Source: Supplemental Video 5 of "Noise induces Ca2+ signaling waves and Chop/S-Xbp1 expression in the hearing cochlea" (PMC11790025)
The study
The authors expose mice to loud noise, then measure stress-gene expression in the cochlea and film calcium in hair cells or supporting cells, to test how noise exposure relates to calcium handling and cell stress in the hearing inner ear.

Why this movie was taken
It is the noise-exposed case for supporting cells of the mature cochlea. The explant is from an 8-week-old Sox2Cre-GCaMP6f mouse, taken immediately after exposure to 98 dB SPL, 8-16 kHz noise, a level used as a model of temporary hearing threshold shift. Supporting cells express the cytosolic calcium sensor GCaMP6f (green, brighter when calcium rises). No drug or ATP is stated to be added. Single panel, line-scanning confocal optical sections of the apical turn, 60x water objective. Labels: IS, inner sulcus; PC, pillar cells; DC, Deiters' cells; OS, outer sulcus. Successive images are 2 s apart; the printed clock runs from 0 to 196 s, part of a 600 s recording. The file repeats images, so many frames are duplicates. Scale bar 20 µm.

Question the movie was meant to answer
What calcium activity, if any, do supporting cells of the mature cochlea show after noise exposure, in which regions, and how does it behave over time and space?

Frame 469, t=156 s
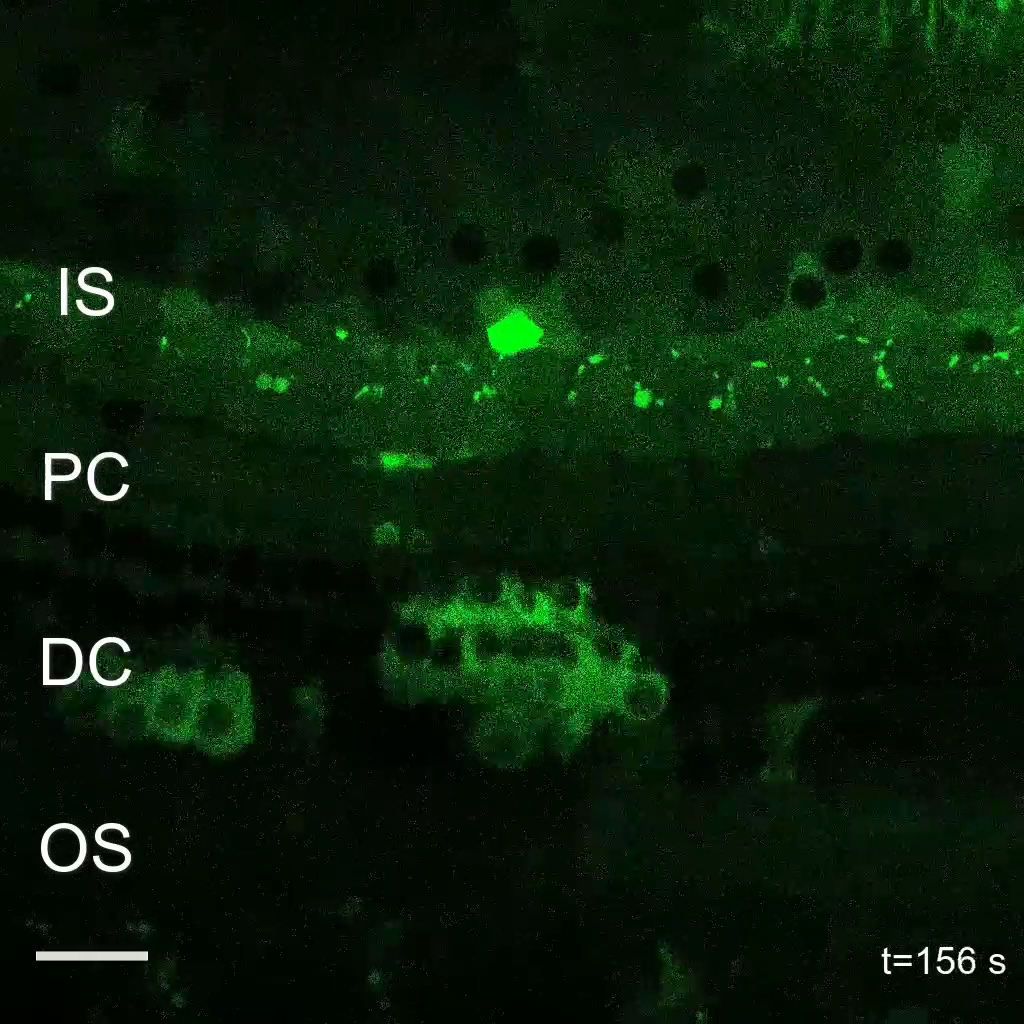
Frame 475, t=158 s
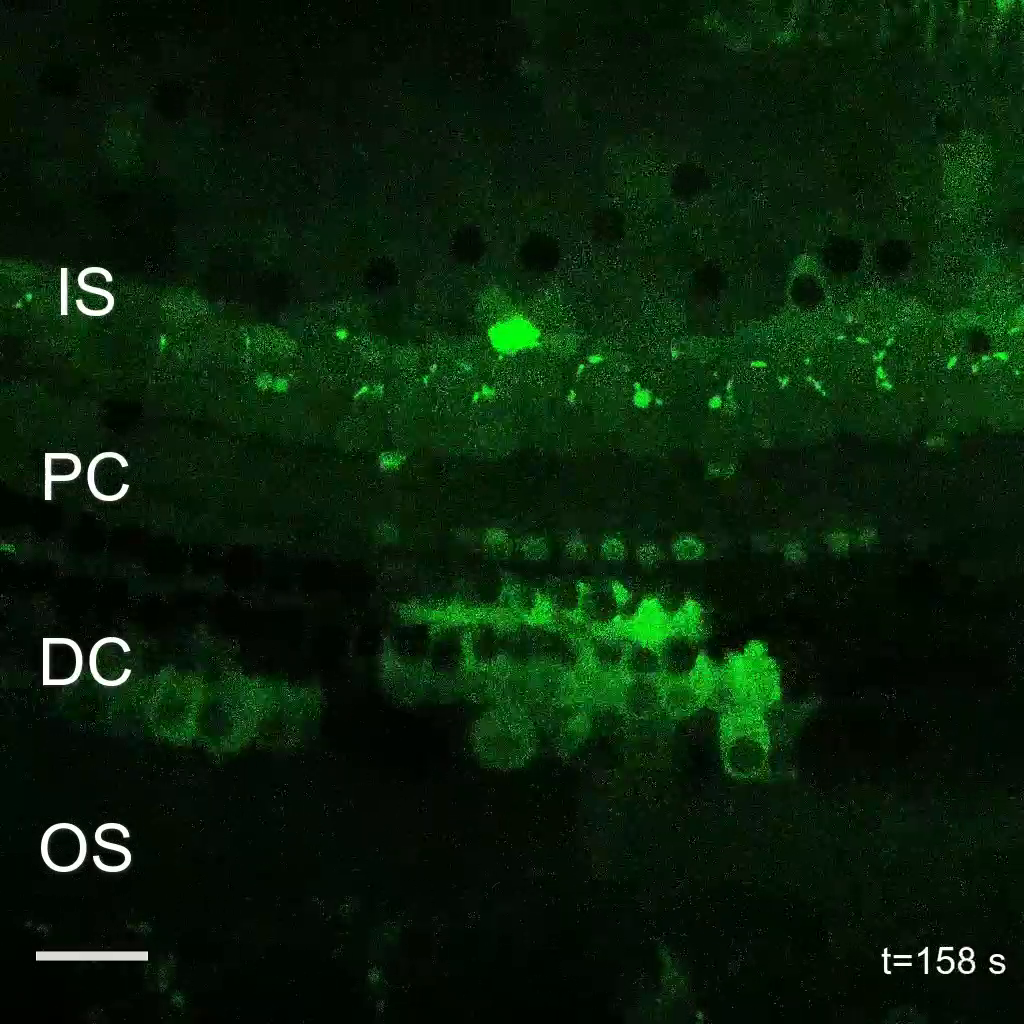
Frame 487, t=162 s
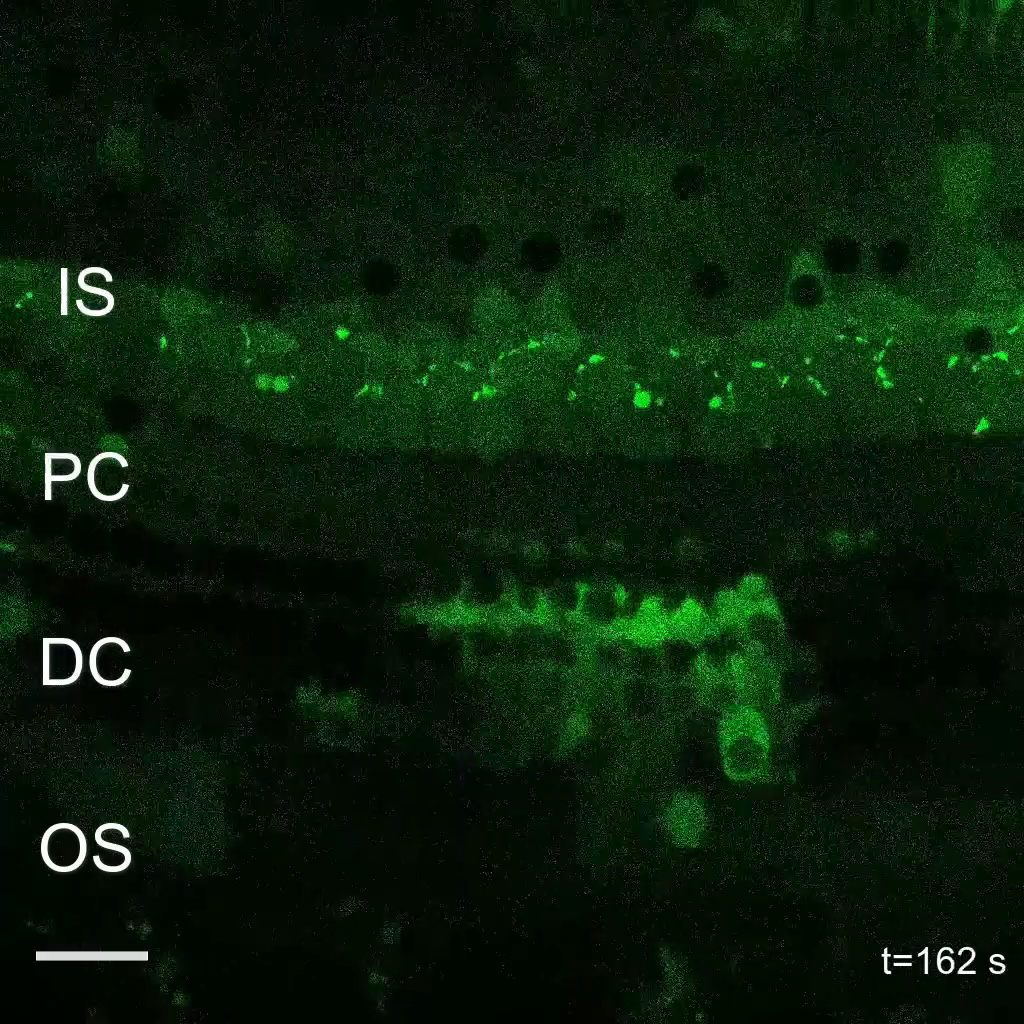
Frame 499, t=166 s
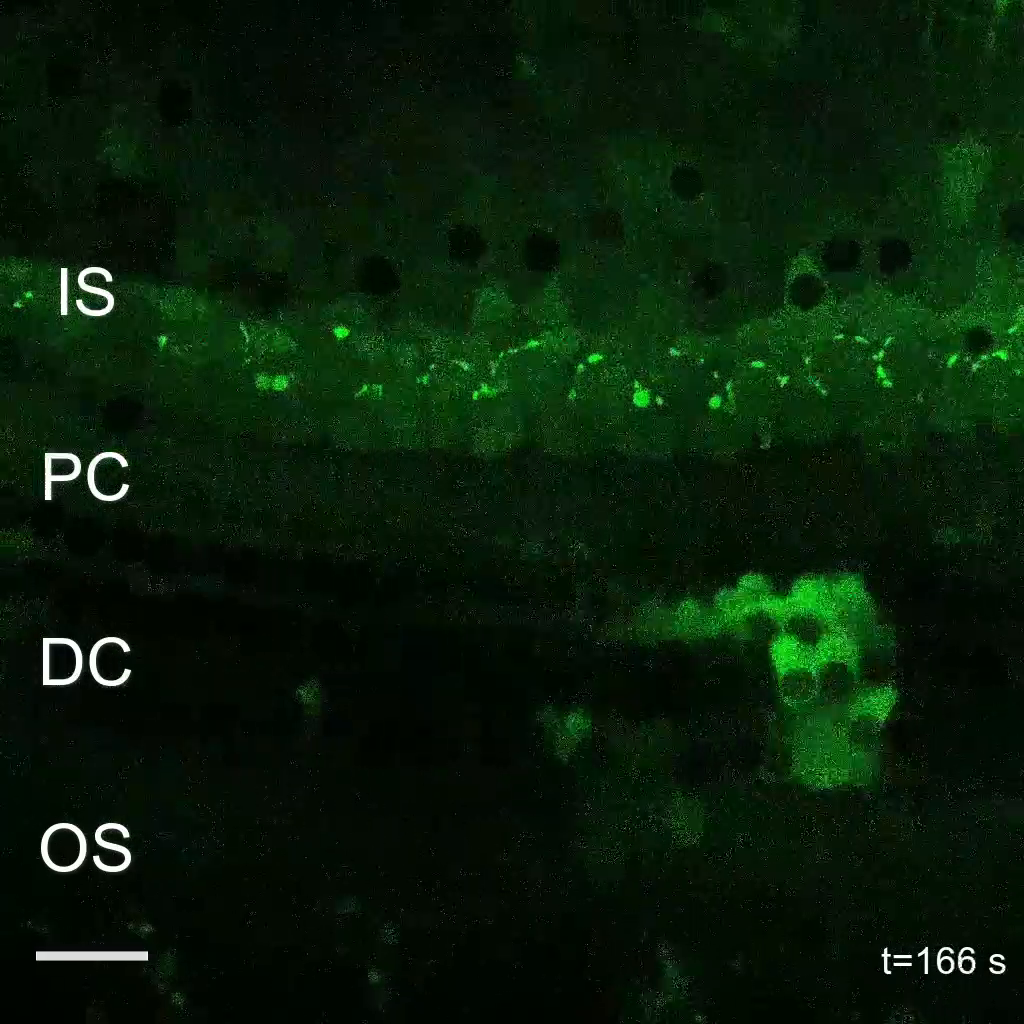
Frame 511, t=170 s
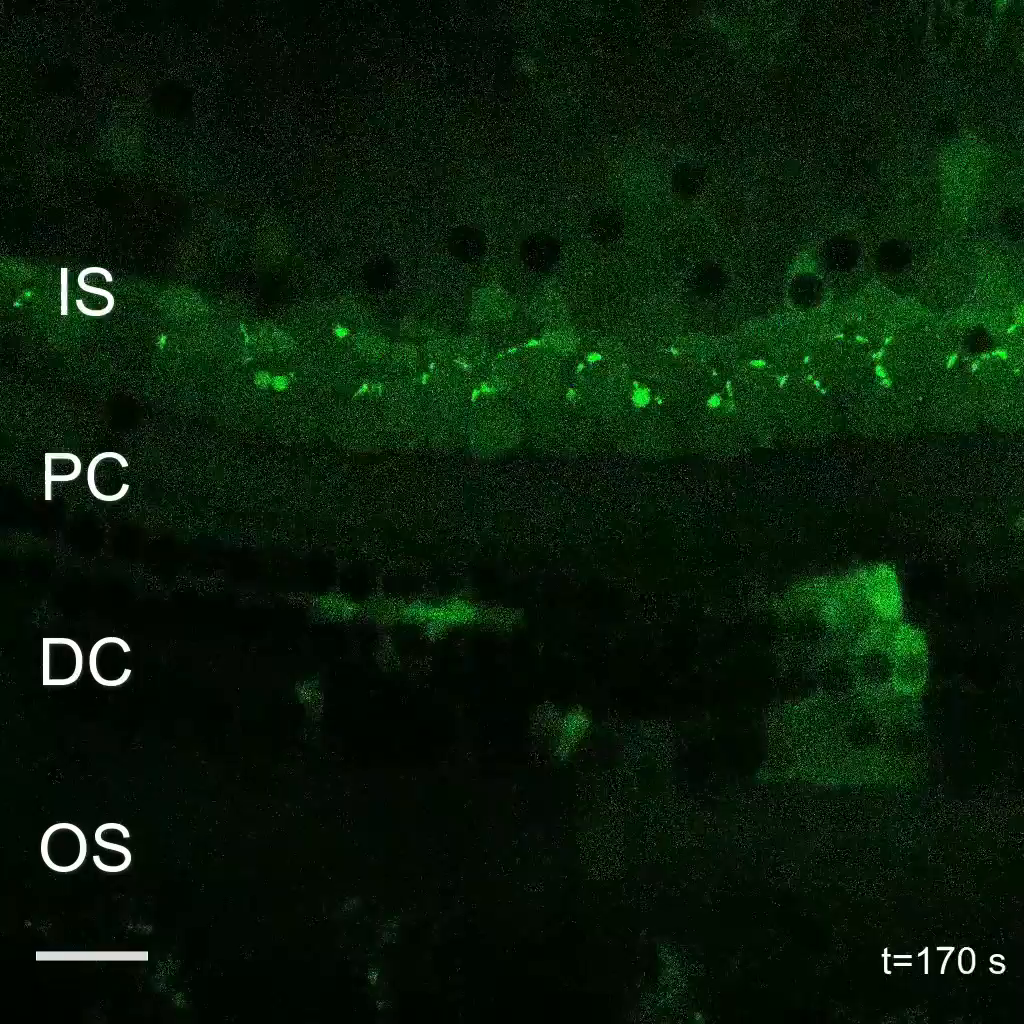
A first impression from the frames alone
Two pairs of Deiters' cell calcium waves meet and go out. Seen: on two occasions fronts approach through unlit tissue, cells in the gap light, and nothing continues past the meeting. At 186 s only about one cell's width separates the fronts; that cell lights by 188 s and then everything clears. Established: excitable, regenerative media with refractoriness annihilate on collision, whereas simply diffusing messengers would add. Inference: adult Deiters' cells may form an excitable sheet whose refractory period outlasts the transit of a wave. Only two collisions were seen, and the entering wave was already stalling before contact, so independent exhaustion remains possible.

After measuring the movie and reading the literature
Two inner-ear calcium waves meet and fade
In one noise-exposed mouse cochlea one pair of calcium waves in Deiters' cells met head-on and both went out, but all three unopposed waves that could be followed also died inside the field, one at that same spot, so the movie does not show that the meeting stopped them.

What cannot be tested comes first. Showing that one calcium wave stops another needs paired and single waves at the same place, repeated in several cochleae. This movie gives one resolved meeting and one same-place single wave; the other opened movies give none.

Deiters' cells support the outer hair cells and are joined by gap junctions, so a calcium rise can pass from cell to cell. The first reader saw two pairs of waves meet and go out. One of the two holds. In the top Deiters' row a front from the left and one from the right edge of the field form a clear V. At 186 s they were 3-4 µm apart, at 188 s joined, and by 194 s gone. Drift was at most 1.4 px. In the other pair, an outer cluster crept towards a larger lit group whose edge stood still, and the gap lit dimly within one 2 s image; two approaching fronts are not resolved, and passage through lit tissue could not be seen.

Did meeting stop the second pair? Three of three unopposed waves with an end in view also died inside the field. One, some 16 s earlier, died at x of about 924-936 px, where the second wave ended at about 928. The second wave also ended in the lower rows, which the opposing wave never entered. The entering wave had already stalled. These are the single-wave stops that the first reader named as refuting evidence.

One measurement goes the other way. The unopposed wave faded as it stopped, to 57 and then 23 counts at x=904 and 920. In the meeting those positions reached 92 and 90. At least one front still had drive at contact, so annihilation stays open at about 30%.

Refractoriness was not measured. Cells stay up about 6 s. Tissue near the meeting lit again after 14-20 s. Elsewhere in the sheet 18 of 196 two-peak intervals were 6 s, which argues against a long refractory period, though a few seconds would be enough for annihilation.

The paper reports wave rate, decay and distance, not meetings. The nearest paper describes waves in adult Deiters' cells that end at variable places, with no collision in its text as searched.

Seen: one head-on meeting followed by extinction, in one explant. Inferred, about 60%: independent exhaustion. Untested: cause, mechanism and any role of noise.

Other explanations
1. True annihilation by refractory tissue (about 30%). For: V-shaped kymograph, gap cells lit once, no passage, no extra peak, strong response at contact. Cells stay up about 6 s (FWHM median; 10-90% 4-8 s), so tissue behind each front was still high. Against: the same stop without a collision. Refractoriness was not measured directly. Near the meeting, tissue re-lit 14-20 s after its first rise. Over the whole sheet, 31 of 196 clear two-peak intervals were 10 s or less and 18 were 6 s, the listed ones near x 300-412 (neighbouring blocks are not independent, and overlapping cells could mimic re-firing). This argues against a long refractory period there, but one of a few seconds would still allow annihilation.
2. Fixed weak coupling near x 930 (within the 60%; not separable). For: the first wave's stop. Against: the entering wave crossed from about 1000 to 916 in the top row.
3. Partial depletion by the wave 16-20 s earlier. For: second-wave peaks were somewhat lower at x 840-888 (110, 70, 103, 96 against 119, 97, 128, 119). Against: they still fired, and the meeting cells fired more strongly than before. Untested.
4. Artefact or focus (under 5%): drift 1.4 px or less, nuclei fixed, fronts move cell by cell. Continuation outside the optical plane cannot be excluded.
5. First 'meeting': one cluster's wave running up to already lit tissue, the best reading of that event.

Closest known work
Nearest: PMC6312409 (opened), adult mouse organ of Corti with kymographs along the Deiters' row. Fast waves of about 7 µm/s (laser permeabilisation); slow periodic waves of 1-3 µm/s that keep amplitude, are blocked by gap-junction inhibitors and 'terminated after travelling variable distances'. Same tissue and same unaided stopping. What differs: its text, by word search and the parts read, has no collision, annihilation or refractory statement; its figures could not be viewed. Left as new: one resolved meeting in adult Deiters' cells, cause unknown.
PMC5317010 (opened): Drosophila disc epithelium; refractory period invoked for intercellular waves. Same principle, other tissue.
PMC10899329 (opened): review of damage-evoked cochlear waves; no collision in the passages returned.
PMC5154517 (opened in part): sound-evoked slow calcium changes in adult gerbil; no meeting in the part read.
PMC13402436 (word search only): no match.
PMC10342047 (not opened; listing): Deiters' cell ATP transients and coupling.

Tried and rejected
Summation at the meeting: peaks not above neighbours, but well above the unopposed wave at the same cells, and indicator saturation possible, so not settled. Refractory period: intervals give only upper bounds, and the short ones (18 of 196 at 6 s) count against a long period. My earlier upper bound of 14-16 s holds only near the meeting. Controls: no adult wave in Video 4; Video 6 labels hair cells; neonatal waves with repeated end points are another age and acquisition. The wave starting about 190-196 s is cut off by the end of the movie and was not counted; nor were waves leaving the field edge.

